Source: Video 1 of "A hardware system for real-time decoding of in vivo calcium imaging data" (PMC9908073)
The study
The authors build a device that processes calcium images from a head-mounted miniature microscope (miniscope) in real time in freely behaving rats, and test decoding of behaviour from neural activity in hippocampal CA1 or orbitofrontal cortex.

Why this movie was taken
To demonstrate the online motion stabilization step, which estimates rigid x-y displacement of each frame against a stored reference image. Grey-level epifluorescence shows a GCaMP calcium indicator in neurons (brighter when calcium rises). The caption does not give the brain region or miniscope model; the paper used GCaMP7s in CA1 and GCaMP6f in orbitofrontal cortex. Left window: sensor video without motion correction; right window: the same video with motion correction. The graph under each window plots x (yellow) and y (green) image displacement between frames; the vertical axis runs from -10 to 10 (probably pixels) and the horizontal axis to 1000 (probably frames). Imaging in the paper was at about 20 frames per second; playback speed is not stated. No scale bar or clock.

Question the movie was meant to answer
How does the image move from frame to frame, and how do the uncorrected and corrected videos compare?

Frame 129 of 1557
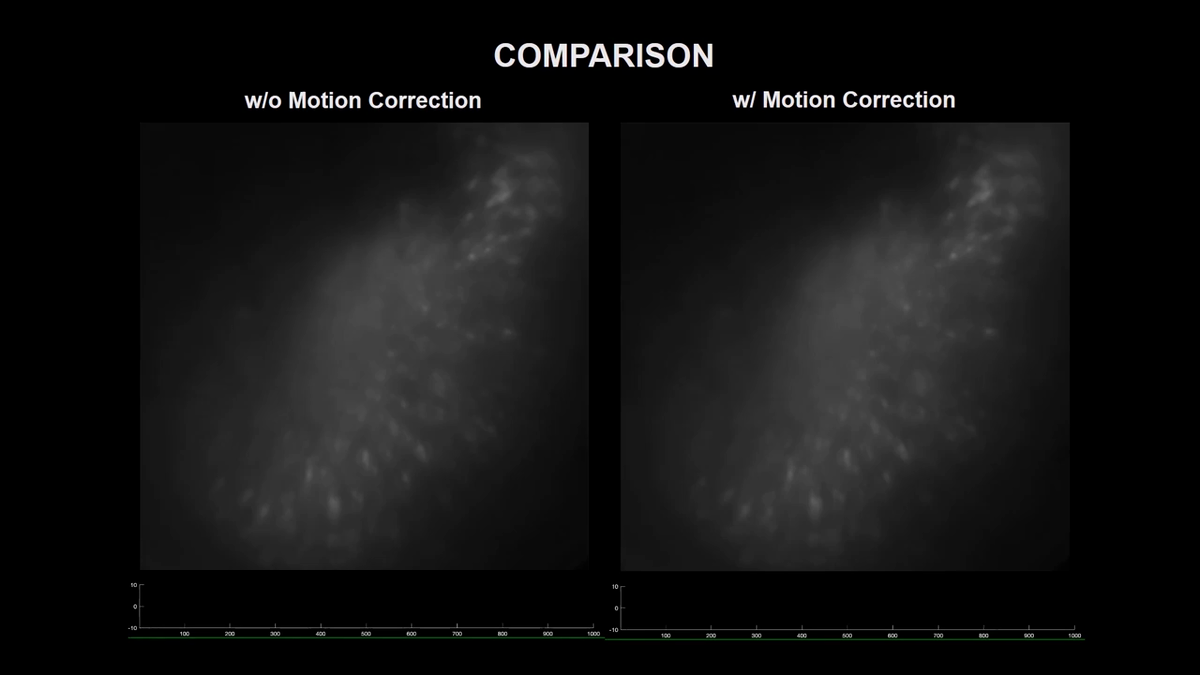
These are neurons in a living rat's brain, probably hippocampal CA1 or orbitofrontal cortex, expressing GCaMP and viewed through a head-mounted miniscope. When a neuron fires, calcium enters through voltage-gated channels and binds the sensor, which brightens within tens to hundreds of milliseconds and fades more slowly as calcium is pumped out. The tissue is soft and not rigidly fixed to the skull or optics, so head movements, and to a lesser degree breathing and pulse, can shift it under the lens. A bright cell sliding off its assigned pixels would then mimic a change in calcium, which is why the experiment tests alignment to a reference image.

At this moment dozens of compact spots, probably somata, stand out along an oblique band of labelled tissue. The band has a broad end with many somata lying side by side (the dense end in these notes) and a narrow end that tapers to a tip (the scattered end), where a compact cluster is brightest now. The diffuse glow between them is probably neuropil and out-of-focus cells, as expected in one-photon imaging; the dark flanks may lack expression or lie out of focus. A single frame cannot separate active neurons from those with high resting fluorescence. The same cells appear in matching arrangements in both windows, and no displacement trace is yet plotted, so movement cannot yet be judged.

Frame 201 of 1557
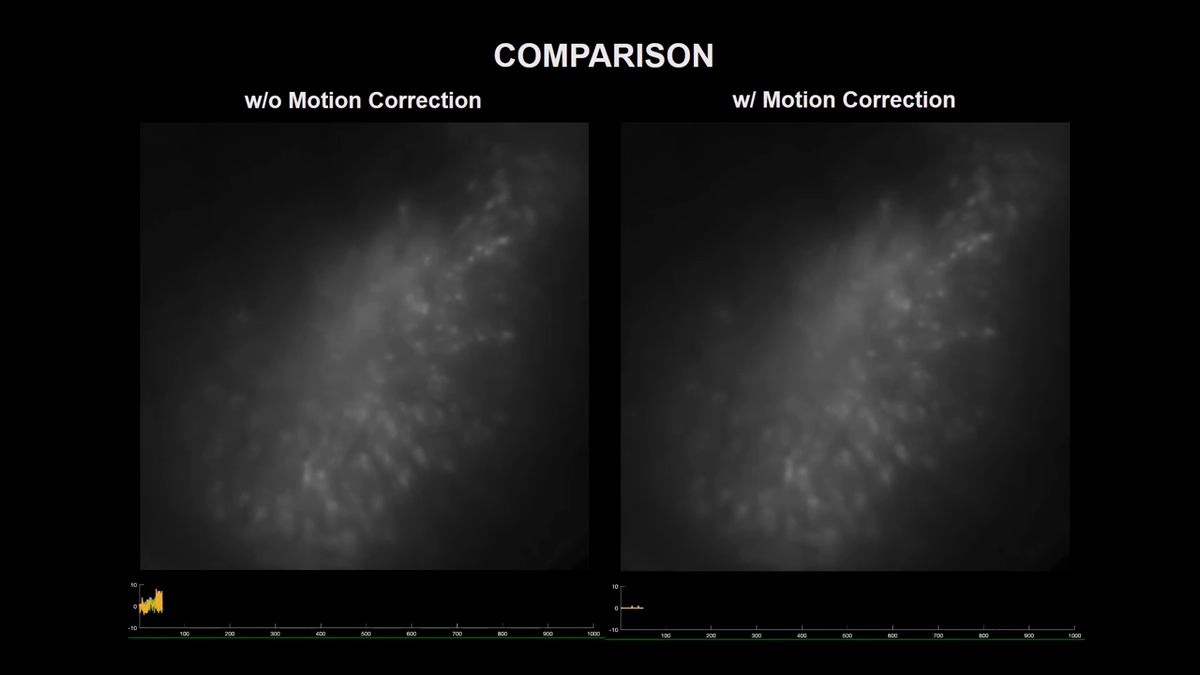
Different neurons now carry the calcium signal. The cluster at the narrow, scattered end brightens for a moment and then dims by nearly a fifth, while cells in the middle and at the dense end gain about a quarter to a third and reveal neighbours that were barely visible. Because these changes appear in both windows, sideways motion alone does not explain them. They probably reflect a changing set of firing neurons, with GCaMP fading in cells that have gone quiet; about 50 plotted points, roughly 2.5 seconds if each is one sensor frame, is long enough for this. The diffuse glow also strengthens, perhaps from neuropil and deeper cells. However, a small change in focal depth or tilt could brighten one end and dim the other, and rigid x-y correction cannot remove it.

The tissue also moves under the lens: uncorrected cells mostly jitter by less than 1% of the window width, with one brief jump of nearly 2% late in the interval, probably a head movement. The plotted uncorrected displacement meanwhile starts to swing between about -2 and 7 from point to point, more than the cells themselves move in the frames seen. After correction it stays near zero with brief, small blips, so each neuron remains close to its assigned pixels.

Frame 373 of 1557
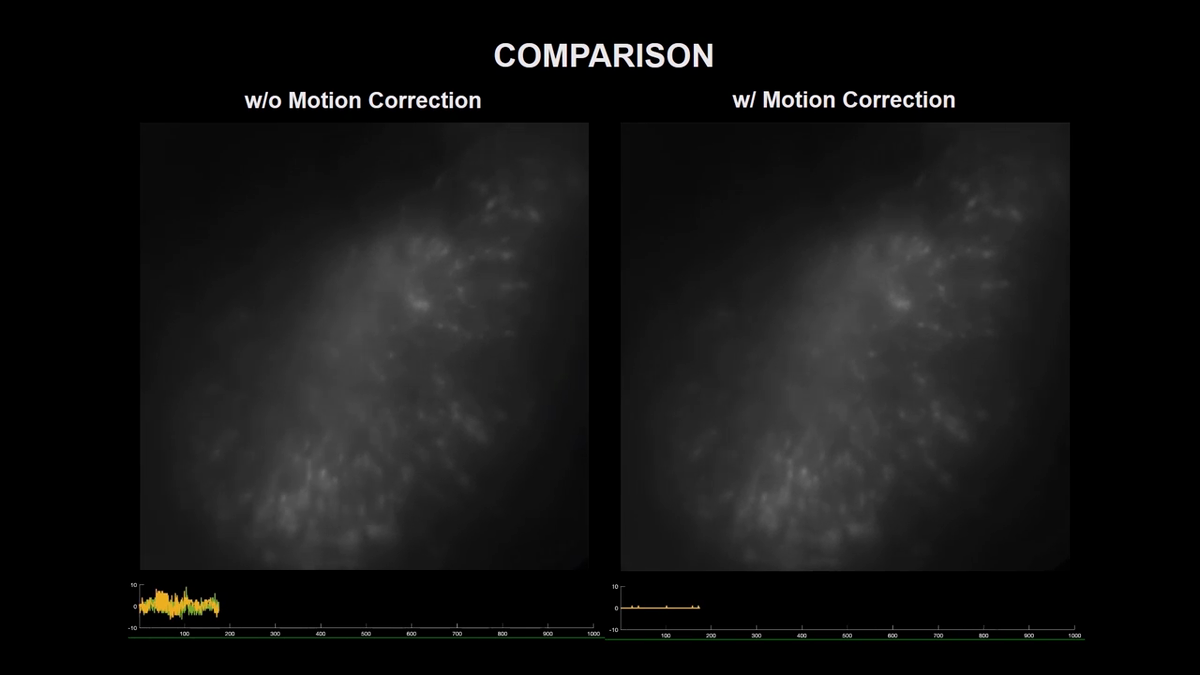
The labelled neurons swap again. Dense-end cells brighten, most in one event that lifts the whole field by about a tenth within some 4 plotted points (0.2 seconds at one point per sensor frame) and then fades over about 15. That fast rise and slower fall, strongest at the dense end and with the somata staying crisp, suit a shared burst of firing followed by calcium clearance. Cells in the middle of the band and their diffuse glow fade, while a compact group toward the scattered end brightens and stays bright. Most of this swap takes roughly 60 plotted points (about 3 seconds). The new pattern then largely holds as the tissue dims slightly.

So many cells changing together also leaves room for the tissue shifting slowly in depth or tilting, with real calcium transients superimposed.

The plot shows a brief spike near 9 around point 100, yet the uncorrected cells hardly move near that time; they do shift sideways by a little over 1% of the window width late in the interval, with no new pattern of cells. Corrected displacement stays near zero, yet the swap appears there too, so x-y alignment cannot exclude an axial cause.

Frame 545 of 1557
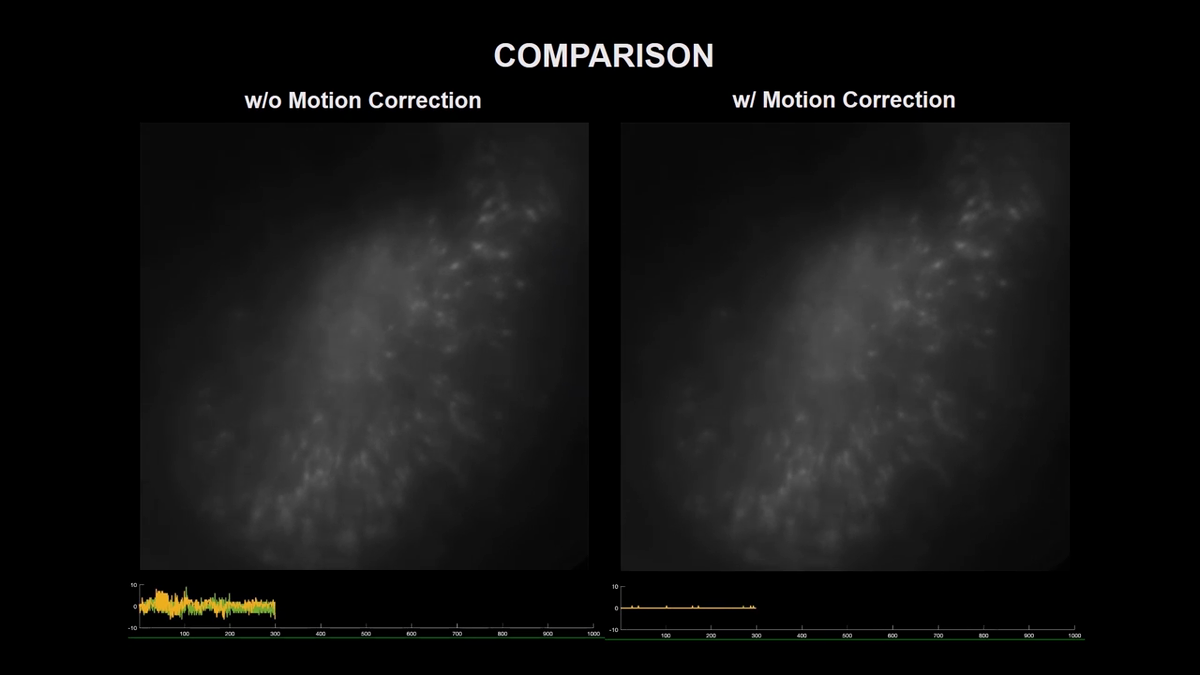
The labelled neurons change in two steps that probably have different causes. First, the compact group near the scattered end dims while the dense end stays bright and fairly sharp; a change this local fits calcium being cleared from cells that have stopped firing. Then cells across the whole band blur together, and about 20 plotted points later (roughly 1 second at one point per sensor frame) many small, crisp somata stand out at the scattered end, while the dense end resolves into finer spots. They then fade gradually, though many remain visible.

Blurring and resharpening across the band strengthens the case for the tissue shifting in depth or tilting, although video compression could add to the blur. Bursts of firing may add brightness to some of the newly sharp cells, since the scattered end gains about 15% and then fades over a second or two.

The plot shows only jitter of a few units here, but the uncorrected cells jump several times by about 1% of the window width around the blur, so a head movement that also changed depth is plausible. Corrected displacement stays near zero with tiny blips, yet both windows show the same switch, so lateral slippage does not explain it.

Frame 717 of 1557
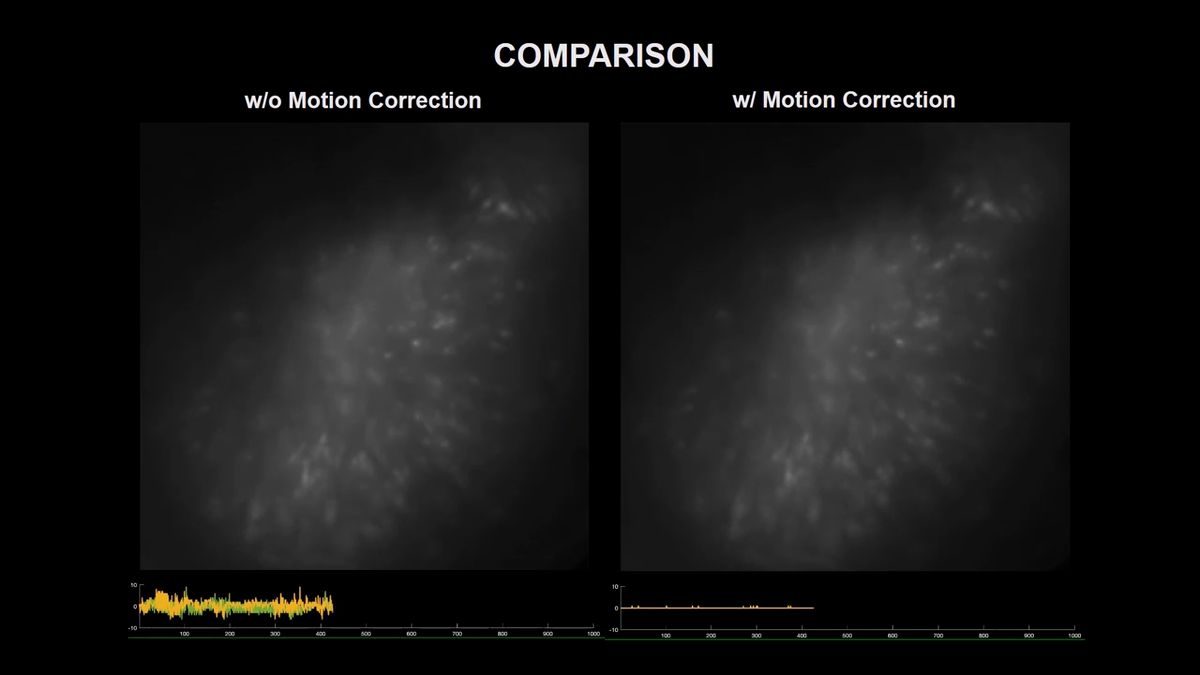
The neurons exchange signal gradually, through firing, a slow depth change or both, and a sideways head movement does not seem to drive it. Cells at the dense end lose many of their fine, crisp spots and soften, while separate somata become easier to resolve in the middle of the band and along its flank. The fastest part of this exchange comes before and around a brief spike near 8 in the uncorrected plot, at about point 350, yet the uncorrected cells stay within a small fraction of a soma spacing at that time. About 20 plotted points later they do slip together by about 1.5% of the window width for some 15 points (roughly 0.75 seconds at one point per sensor frame), and the pattern of bright cells hardly changes as they go and return.

Against this softer background, a small group of cells on the mid-band flank brightens and remains visible, and a few cells at the dense end later brighten while their neighbours stay blurred. Such local increases fit firing and calcium entry better than a focus change across the field, although uneven tilt could contribute.

Corrected displacement stays near zero with tiny blips, and both windows show the same new pattern, so lateral alignment holds while axial movement remains unresolved.

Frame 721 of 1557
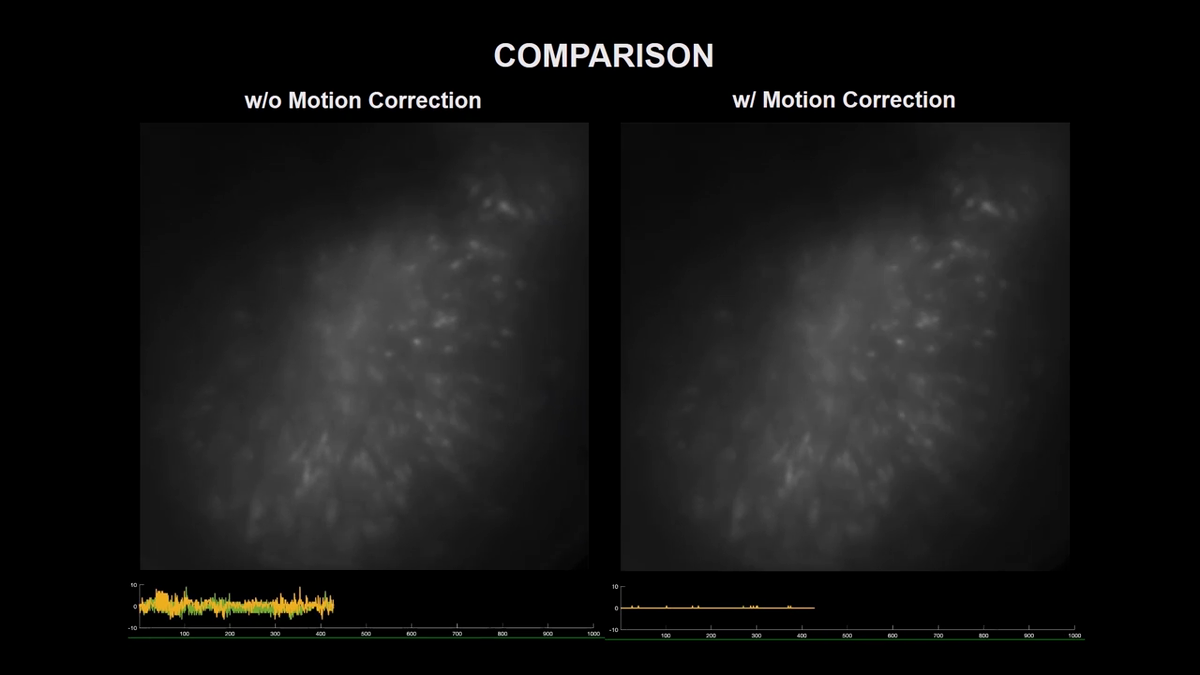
The neurons begin to gain signal together. Over about three plotted points (roughly 0.15 seconds at one point per sensor frame) the mid-band flank brightens by about a tenth and the whole field by about half as much, while the mid-band group and the few bright cells at the dense end persist in both windows. GCaMP generally takes longer than this to fade, so the persistence does not show that these older cells are still firing.

Several somata along the flank, between the mid-band group and the scattered end, look brighter and crisper, one of them most clearly. GCaMP can start to rise this fast, and the uneven gain, largest along the flank and small in the band's core, fits calcium entry in a subset of cells. A slight focus shift or refreshed video detail could also sharpen them, so firing needs the rise to continue and then decay.

The corrected trace stays flat near zero and the cells keep their relative positions, so there is no new sign of sideways tissue slippage in the corrected view.

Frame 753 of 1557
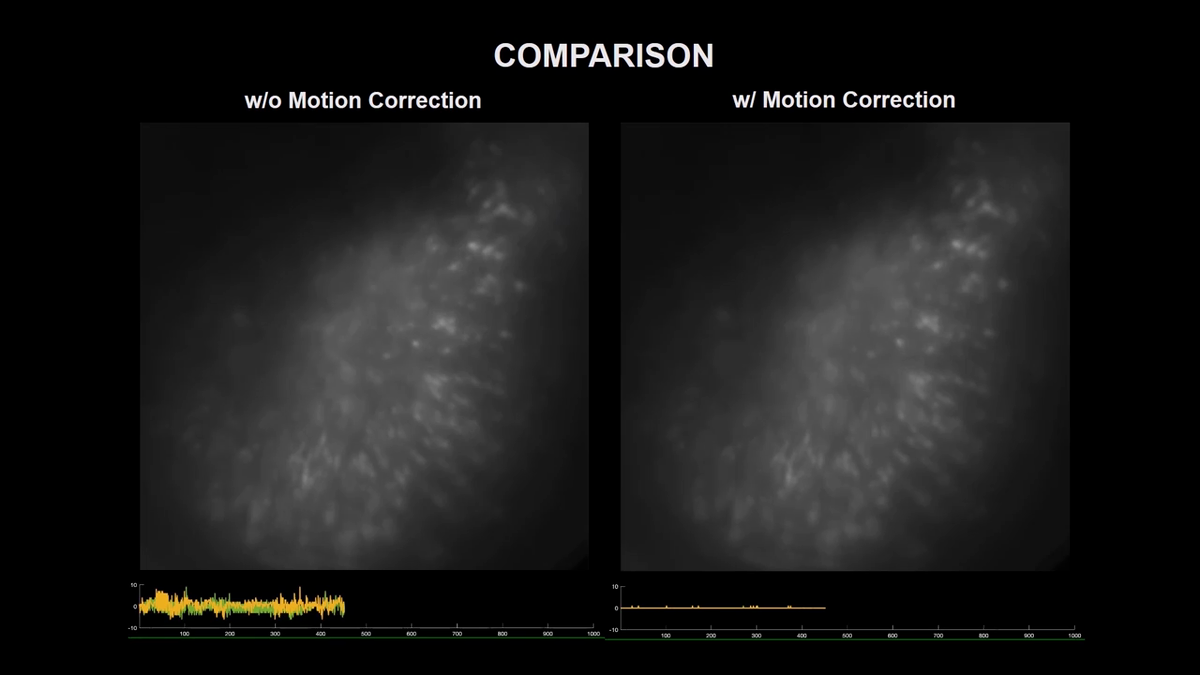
Neurons along the flank probably gain calcium over about 25 plotted points (roughly 1.2 seconds at one point per sensor frame), continuing the rise that began in the last note. A few somata between the mid-band group and the scattered end brighten most. The mid-band group becomes brighter and broader, and a cluster on its dense-end side emerges. The flank and the scattered end gain about a fifth while the band's core gains less than a tenth, and this gradual, uneven rise, visible in both windows, fits firing, but its decay has not been seen. Somata also become more distinct at both ends and the diffuse glow strengthens, so a slight depth shift or tilt may contribute.

A brief blur erases fine somata first in the uncorrected window, then separately in the corrected one. Tissue defocus should affect both copies of a synchronised video together, so encoding or a display lag may be involved; I therefore gave the earlier blur and resharpening too much weight as evidence of axial movement.

The uncorrected cells hardly move in this interval, although the plot keeps jittering by a few units; corrected displacement stays near zero.

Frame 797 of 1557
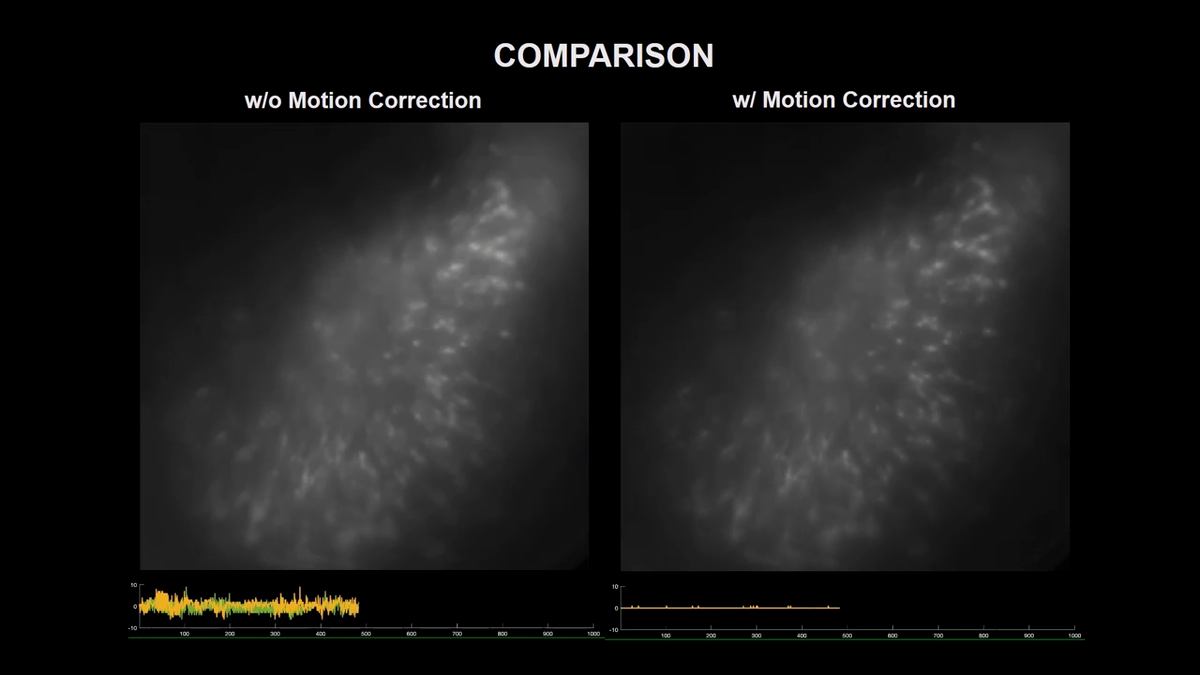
Neurons at the scattered end probably join in a rise in calcium over about 30 plotted points (roughly 1.5 seconds at one point per sensor frame). The few bright somata there gain neighbours step by step until they form a crowded patch. The diffuse glow around them strengthens mainly at the end, which fits added neuropil and out-of-focus fluorescence. Meanwhile, the mid-band group dims and breaks into separate small spots, while a few cells beside it emerge.

That dimming supplies some of the decay missing from the last note, so firing followed by calcium clearance becomes more plausible for this group. A tilt of the tissue could still favour the scattered end, especially as many cells appear together. The late glow is stronger in the uncorrected window, so a display lag or encoding may affect its apparent timing.

Uncorrected jitter remains a few units with no new large excursion. Corrected displacement stays near zero apart from a tiny blip near point 460, so sideways slippage does not explain the new pattern.

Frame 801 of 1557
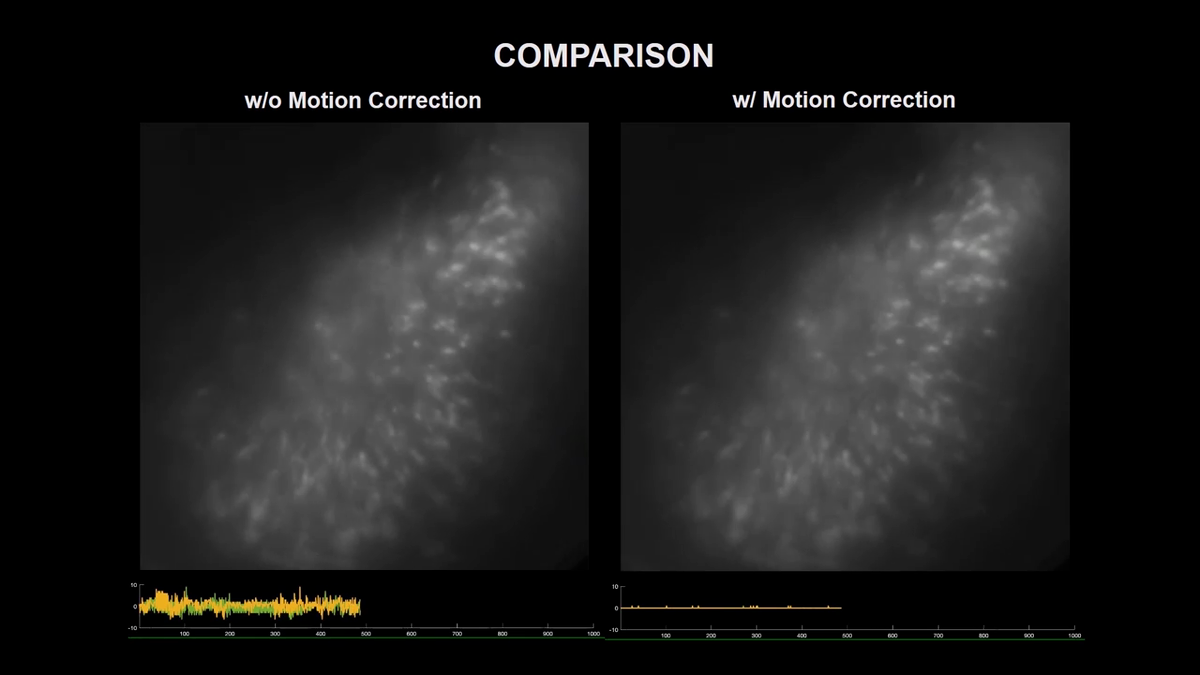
The scattered-end tissue flares while the same neurons keep their arrangement. Over about three plotted points (roughly 0.15 seconds at one point per sensor frame) the glow around the crowded patch jumps by about a third in the corrected view, the flank by about a fifth, and the band's core and dense end by only about a tenth. No newly bright soma stands out, and the cells already visible stay distinct.

A synchronous input could raise neuropil calcium this quickly in one region, and so uneven a rise does not suit a uniform change in illumination. It could equally come from a small tilt or from light spreading from below the focal plane, since the dark tissue beyond the tip brightens as well. The uncorrected view flares first and is already easing as the corrected view reaches its peak, which supports the suspected display lag.

Corrected displacement stays flat near zero, so sideways slippage does not explain the brightening.

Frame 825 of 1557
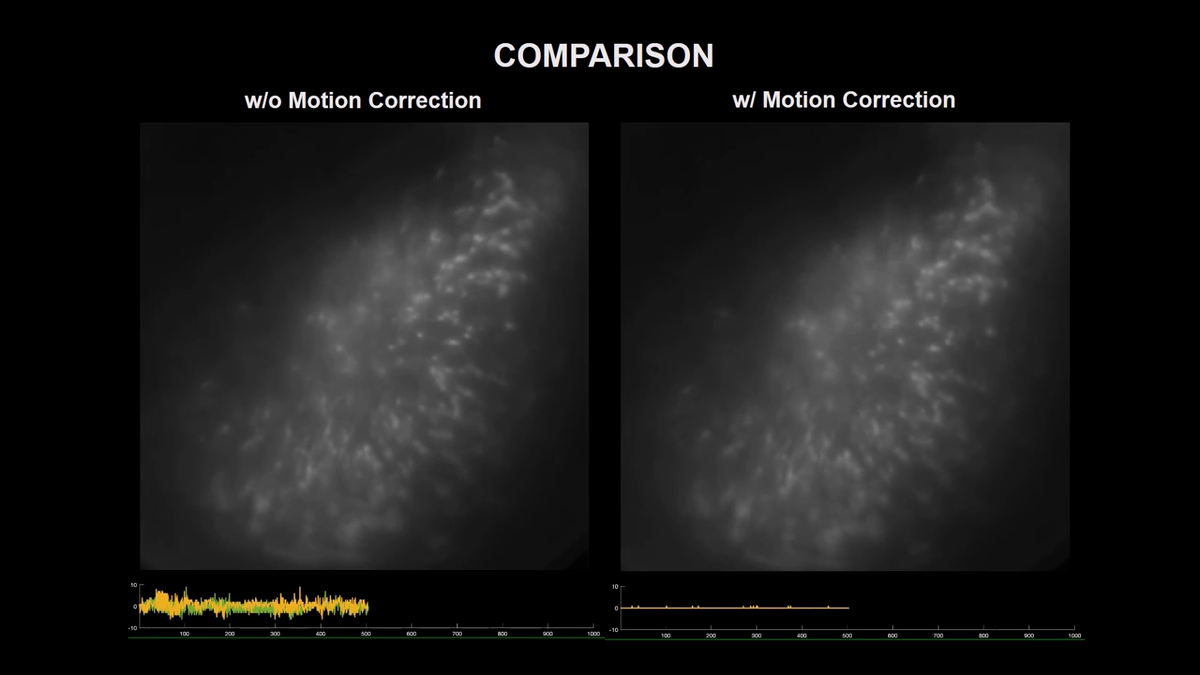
The tissue slips sideways under the lens late in this interval, probably as the animal moves its head. In the uncorrected view, isolated somata beside the band and the bright scattered-end cells shift together toward the scattered end by a little over 1% of the window width, keeping their spacing. This fits near-rigid motion of the tissue or optics. Their corrected counterparts stay almost in place and the corrected trace remains flat, so a pixel there keeps sampling the same neuron.

The scattered-end flare fades before this: about a fifth of its brightness goes within some 7 plotted points (roughly 0.3 seconds at one point per sensor frame), while the dense end and core lose only about 5%. Fine somata soften for a few points and then return at lower brightness. So fast a fall is quick for many GCaMP neurons clearing calcium together, so the flare looks less like a simple synchronous input, although a short neuropil burst remains possible. Mid-band flank cells later brighten modestly with their surrounding glow, possibly from renewed firing, although a slight tilt remains possible.

